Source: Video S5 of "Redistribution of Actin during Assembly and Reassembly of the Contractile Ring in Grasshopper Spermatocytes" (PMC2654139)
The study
The authors work with primary cultures of spermatocytes from the grasshopper Melanopus femurrubrum, spread and flattened under halocarbon oil. They ask how actin reaches and leaves the contractile ring during cytokinesis, using microneedle manipulation of the spindle and live imaging of labelled actin.

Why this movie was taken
It is one of several ways of following actin in living cells. A spermatocyte was microinjected with a trace amount of phalloidin conjugated to the quantum dot Qdot 655. Phalloidin binds actin filaments; at this low dose it binds at scattered sites, so bright dots are photostable marks on filaments. Both cortical and cytoplasmic filaments can be labelled, and Qdots can clump. Microtubules and chromosomes are not labelled; the paper takes dark round areas within the cell as the regions occupied by segregated chromosomes. Single greyscale fluorescence view, 50 frames, beginning around the onset of cytokinesis. No clock or scale bar is visible in the frames seen; frame interval is not stated.

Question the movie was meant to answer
How are Qdot-labelled actin filaments distributed in the cell during cytokinesis, and does that distribution change over time?

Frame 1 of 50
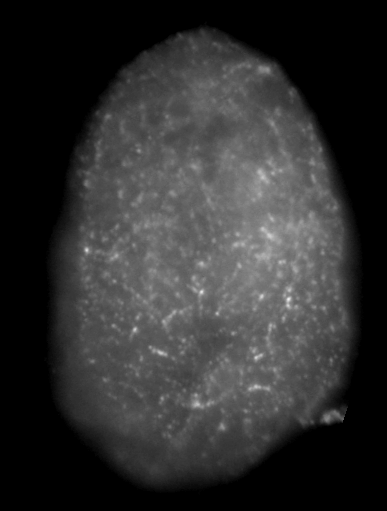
This grasshopper spermatocyte is about to divide in two, and its actin filaments are still spread through the cell rather than gathered into a ring. In dividing animal cells generally, the anaphase spindle's microtubules localise RhoA activity to the equatorial cortex, where formins assemble actin and myosin II pulls the filaments together into a furrow. What is less settled is where those filaments come from: they may be polymerised in place, or carried in from elsewhere in the cortex or cytoplasm. Trace Qdot-phalloidin probes this by marking scattered filaments whose positions can be followed over time, although phalloidin favours stable filaments and Qdots can clump.

The cell is a smooth oval with no clear indentation at its middle, consistent with the onset of cytokinesis. Labelled actin lies along the margins and across the flattened cell body, mostly as single puncta, with some short rows that probably trace filament bundles. These point in various directions and form no equatorial band, but the spread is not even: one side of the equator holds a hazy patch about 30% brighter than the opposite side, perhaps out-of-focus labelled actin. Two poorly defined dim areas, one toward each end, may be the segregated chromosomes; if so, the spindle lies along the cell's long axis and the furrow should form across the middle. In one flattened view, cortical and cytoplasmic filaments cannot be cleanly separated.

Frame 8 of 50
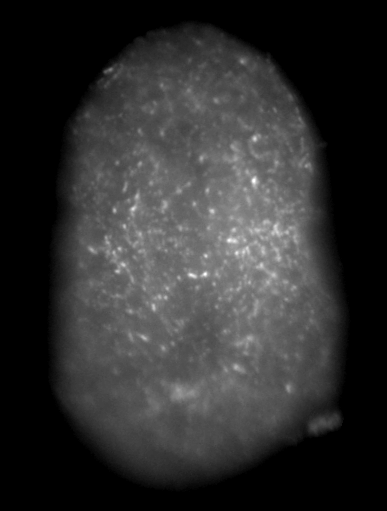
The spermatocyte has begun to furrow, and labelled actin is concentrating beside the ingressing cortex. The margin on one side of the equator has turned from convex to gently concave, while the opposite side is still nearly straight, so ingression is starting unevenly. Myosin II is probably already pulling on equatorial filaments there.

Next to that indentation lies a cluster of puncta and short rows. It sits where the hazy patch lay at frame 1 and is already sharp once the focus has changed at frame 2, so much of it was there before the margin bent. It then becomes modestly denser and shifts inward with the margin. Filaments may be arriving from neighbouring regions, or the shrinking cortex may be crowding those already present; phalloidin-marked filaments rearranging would fit either. A looser group of rows lies on the opposite side of the cell's midline. Several bright marks nearer the cell's middle stay recognisable while shifting only slightly, so not all labelled actin is streaming into the furrow.

The sparser puncta toward one pole are not good evidence of clearing: most vanished in a single early step along with a change of focus. The dim area on that side of the equator persists, supporting its reading as a chromosome mass.

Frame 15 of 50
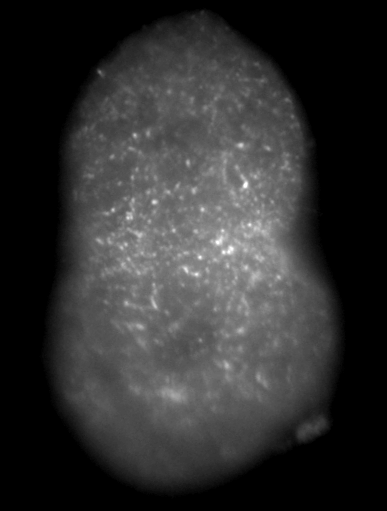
The contractile ring is now constricting the spermatocyte from both sides. The first indentation has deepened steadily into a clear notch, and the opposite margin, nearly straight before, has become gently concave. The furrow is still lopsided, so contraction probably began, or meets less resistance, on the leading side. The cell has lengthened slightly and its two halves are rounding out, as expected if cytoplasm squeezed from the equator moves into the future daughters.

The labelled actin beside the notch is carried inward about as far as the cortex itself and packed into a narrower zone, which fits filaments being gathered by myosin II-driven shortening. A slower drift extends beyond the notch: most marks in both halves move a short way toward the equator, by roughly 1% of the cell's length, and those on the lagging side move in toward the midline. They do this while the cell's ends move apart, so stretching of the cell cannot explain it; a cortical flow or filaments under pull would. The drift is uneven, since a short curved bundle near the midline keeps its identity and bends only slightly. The latest softening of puncta at the notch coincides with a focus shift and need not mean filament loss. Dim areas on both sides of the furrow still fit separated chromosome masses.

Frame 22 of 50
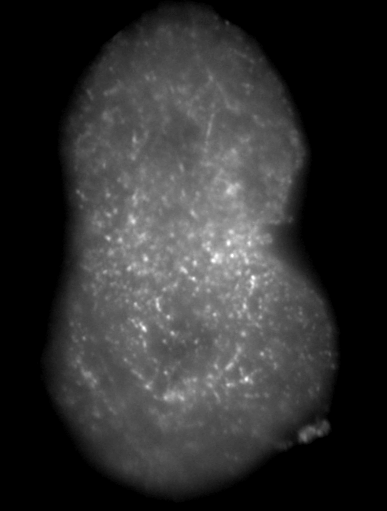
The contractile ring keeps constricting, still mostly from the leading side: the notch deepens and its lips steepen, while the opposite margin advances only a little. Neighbouring actin is displaced with the narrowing waist. A bright mark flanking the notch drifts steadily toward the cell's midline, and the bundle beside it folds into a bent shape. That fits filaments towed by a cortex under myosin II tension, though squeezed cytoplasm could also push them. The short curved and rod-like bundles nearer the centre still barely move.

In the daughter on the far side of the equator from that bent bundle, an arc of sharp puncta and rows now borders the dim chromosome area. This is not sudden assembly: blurred patches already lay there, and a focus change resolves them while softening the other daughter. It supports the earlier caution about polar clearing, because substantial labelled actin remains outside the furrow. The arc probably lies where spindle and chromosomes exclude filaments, but could be cortical.

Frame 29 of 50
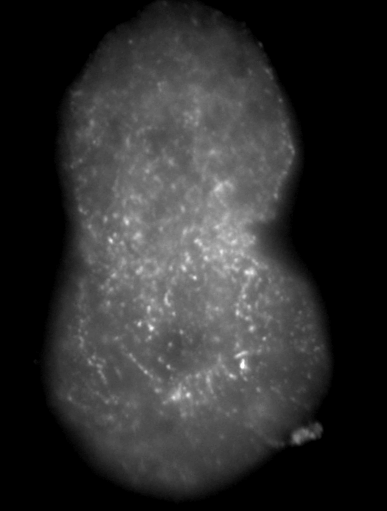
The contractile ring is still narrowing the spermatocyte's waist from the leading side, where the notch advances further while the opposite margin becomes only slightly more concave. The labelled actin at the notch travels inward too: marks on the cluster's inner edge move in the same direction, somewhat less far, so those filaments are probably coupled to the contracting cortex. The cluster now looks hazier, from crowding or defocus, so filament loss cannot be inferred.

In the nearer-focus daughter, labelled actin still encircles the dim chromosome area. Rows of puncta run from the furrow shoulder along its side, and its polar edge now resolves into a comb of short, poleward-pointing streaks. Astral microtubules could be aligning these bundles, but they are unlabelled. Beside the comb, a short rod pivots near a bright clump, showing local rearrangement rather than transport to the furrow. In the other daughter, a straight bundle fades as cortical puncta sharpen, more likely a focal change than disassembly.

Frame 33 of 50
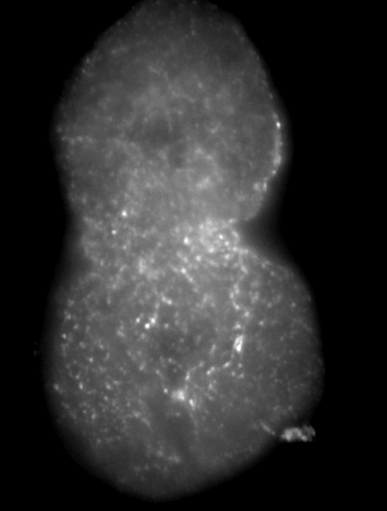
The contractile ring keeps closing, and the waist is about 6% narrower, still mainly through advance of the leading notch. The actin cluster behind it travels inward and condenses into a smaller, more discrete patch of short curved strands and puncta. Myosin II shortening the cortex would concentrate filaments this way, though local assembly of new, unlabelled actin would go undetected.

In the nearer-focus daughter, puncta now form an almost continuous winding chain from the furrow shoulder, past the chromosome area, to the polar clump. The pivoting rod has swung parallel to its bright neighbour, and the pair shifts a short way toward the furrow while the polar clump stays put. The chain may therefore be under tension from the ring, or displaced by cytoplasm. The hooked bundle near the midline opens and reorients almost in place, so transport remains selective.

The comb's abrupt replacement by this chain, alongside a focus change, weakens my suggestion of aster-aligned bundles. The scattered puncta newly sharp along that daughter's outer side, on the lagging side of the furrow, are probably cortical filaments coming into focus. Once sharp, many of them creep toward the furrow and the midline, as a cortical flow would carry them.

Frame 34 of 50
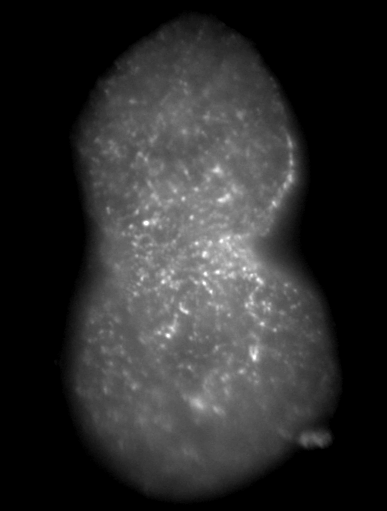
The contractile ring probably narrows the waist only slightly in this single step. The whole cell has been displaced and refocused, so most apparent movement is not transport. Relative to the cell, marks near the lagging furrow margin and those near the notch draw slightly closer together, as a shortening equatorial cortex would predict, but the shift is small and the margins are blurred.

The equatorial actin now resolves into many separate puncta and short strands. Faint strands also lie across the waist just beside the notch, possibly ring filaments aligned with the direction of contraction. Short bundles sharpen in the other daughter where hazy patches already lay, showing again that labelled actin persists outside the furrow.

The outer-side puncta soften again, fitting a cortical layer leaving focus. The winding chain breaks up beyond the furrow shoulder, and its rod pair stays at nearly the same distance from the polar clump, so my suggestion of a chain under tension from the ring is weakened.

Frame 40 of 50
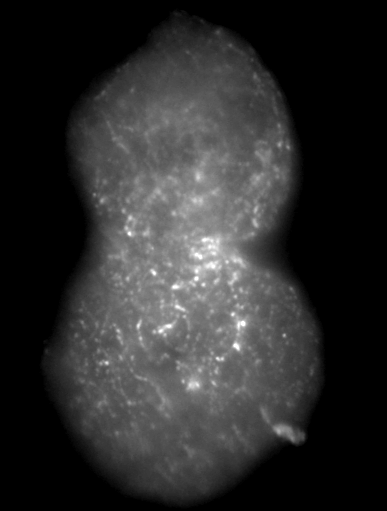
The contractile ring resumes clear closure, mostly in the second half of this interval. Through frames 34–37 the waist hardly narrows, and labelled actin in the two halves makes almost no net movement toward the equator; the two pauses together would fit one contractile system driving both, unless these frames were simply closer in time. The notch then cuts deeper, and the opposite margin becomes more deeply concave as the daughters bulge beside it, so both sides now contribute. Labelled actin behind the notch condenses from loose puncta into a compact patch of thick, short strands, some lying across the waist. This fits myosin II compacting filaments into the ring, although refocusing sharpens the patch.

In the nearer daughter, the winding chain straightens along the chromosome area, while the polar clump and the bright marks probably derived from the rod pair end up nearer the furrow. That partly revives a pull from the ring, but nearly all of this shift falls in the last three steps, when the focus also changes, and midline bundles barely move. Cytoplasmic displacement could also explain it.

The other daughter's row of cortical puncta splits into short strands inside the margin, while long, thin bundles sharpen in the nearer daughter. These probably reflect a new focal plane, and actin clearly remains outside the furrow.

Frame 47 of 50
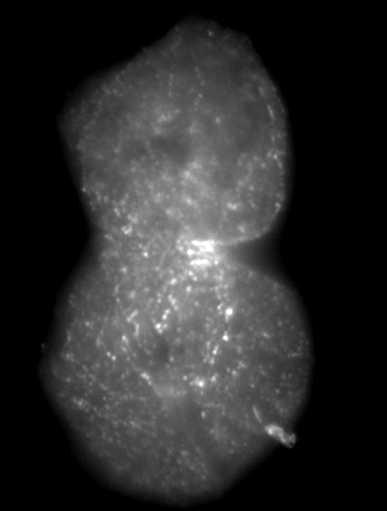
The contractile ring keeps tightening, narrowing the waist by about another 5%, and the actin behind the notch becomes visibly ordered. The leading margin still makes most of the advance; the lagging margin becomes more deeply concave mainly because the daughters bulge out beside it. The compact patch resolves early on into a stack of short, parallel bars lying across the waist, which then persists. That orientation suits filaments being shortened by myosin II, although the stack could include ring actin seen on one surface of the flattened cell.

In the nearer daughter, the bright marks beside the chromosome area move toward the furrow relative to the rest of that daughter, while the polar clump lags, so their chain straightens further. Near the midline, the rod-like bundles I described as barely moving now swing round and break into beaded rows pointing toward the ring. Both rows converge on it, strengthening the case for a pull on connected filaments, though cytoplasmic flow or remaining spindle microtubules could also align them. Most other marks in this daughter also creep toward the furrow while its outer margin stays put, whereas the other daughter's marks show no net movement toward it. The flow of labelled actin is therefore one-sided at this depth, and scattered puncta persist across both daughters.

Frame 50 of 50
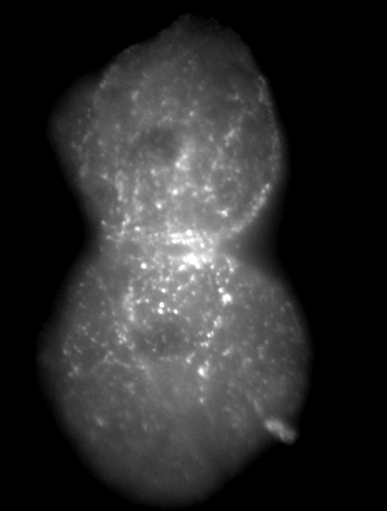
The contractile ring has not finished closing when the movie ends: it narrows the waist only slightly here, leaving a broad bridge between the daughters. The bars behind the notch first bunch together. In the last step, they give way to two groups, with beaded lines on one side extending farther across the waist toward the lagging margin. Their orientation fits ring filaments, but sudden refocusing probably exposes another layer rather than new assembly.

In the nearer daughter, the bright mark and polar clump both shift toward the furrow, mostly in that same step, with little change in their spacing. They could be pulled together, carried by cytoplasm or partly displaced by refocusing. The central beaded row gives way to scattered puncta, so the support it gave to a pull is weaker.

Labelled actin now crowds between the furrow and the dim chromosome area, and the polar region looks sparse. Defocus prevents calling that clearing, but across the movie labelled actin clearly became concentrated at the furrow while much remained elsewhere.

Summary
The spermatocyte divides by building an actin ring at its equator. In animal cells generally, RhoA, formins and myosin II assemble and shorten this ring; none of these was labelled here. At frame 1 the cell is a smooth oval, with Qdot-phalloidin-marked filaments scattered throughout and no equatorial band, although one side of the equator already holds a brighter hazy patch. By frame 8 the margin beside that patch indents and the labelled actin there is modestly denser. By frame 15 both sides ingress, with the first still leading, and labelled actin drifts toward the equator from both halves. From frames 22 to 33 the notch deepens and its actin travels inward, condensing into a smaller patch. Closure nearly pauses in frames 34–37. Between frames 40 and 47 both margins become more deeply concave, the leading one still advancing further, and the patch resolves into short bars across the waist. At frame 50 the waist is a little under three fifths of the original equatorial width, so the daughters remain broadly joined. The frame interval is not stated, so no rates can be given.

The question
The movie answers this partly. The distribution does change: labelled filaments are scattered but already uneven at frame 1, gather beside the furrow from frame 8, form a compact patch at frames 33 and 40, and lie largely across the waist at frames 47 and 50. Marks that can be followed within stretches of steady focus show part of how. Those beside the notch travel inward about as far as the cortex, and many in the cell body creep toward the equator: from both halves in frames 8–14, and mainly in the nearer daughter in frames 43–49. The movement is small, about 1% of the cell's length in each stretch, and uneven, since some bundles stay put. Redistribution of existing filaments therefore contributes, but the movie does not separate cortical flow, pull along connected filaments and cytoplasmic flow, nor show how much actin polymerises in place. Other cells differ: human cells show little equatorward movement of cortical actin (PMC5673306), and worm zygotes can build a ring with strongly reduced flow (PMC7546906). Much labelled actin still remains in both daughters, along their margins and around the chromosome areas. Focus changes, Qdot clumping and the flattened view prevent firm claims about polar clearing or about cortical versus cytoplasmic filaments.

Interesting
1. The furrow starts on the side where signal was already higher at frame 1, and that side keeps leading. The spindle may lie closer to that margin, flattening may resist the other, or the ring itself may be biased, as anillin biases it in worm zygotes (PMC12013513). The asymmetry is certain, its cause unknown. Image microtubules, then shift the spindle with a microneedle and see whether the leading side switches.

2. Labelled actin repeatedly borders the nearer daughter's chromosome area (frames 22–50). The spindle may exclude filaments, or filaments may associate with its remnants. I am moderately sure of the border, less of its depth. Confocal imaging with labelled microtubules, before and after nocodazole, would test this.

3. A row of puncta lines the other daughter's margin beside the notch, and lies nearer the notch at frame 50 than at frame 33. This could be cortical actin flowing toward the ring. My confidence is low, because individual marks in this row were not followed between those frames and focus changed. Track single Qdots in three dimensions at short intervals, with and without myosin II inhibition.

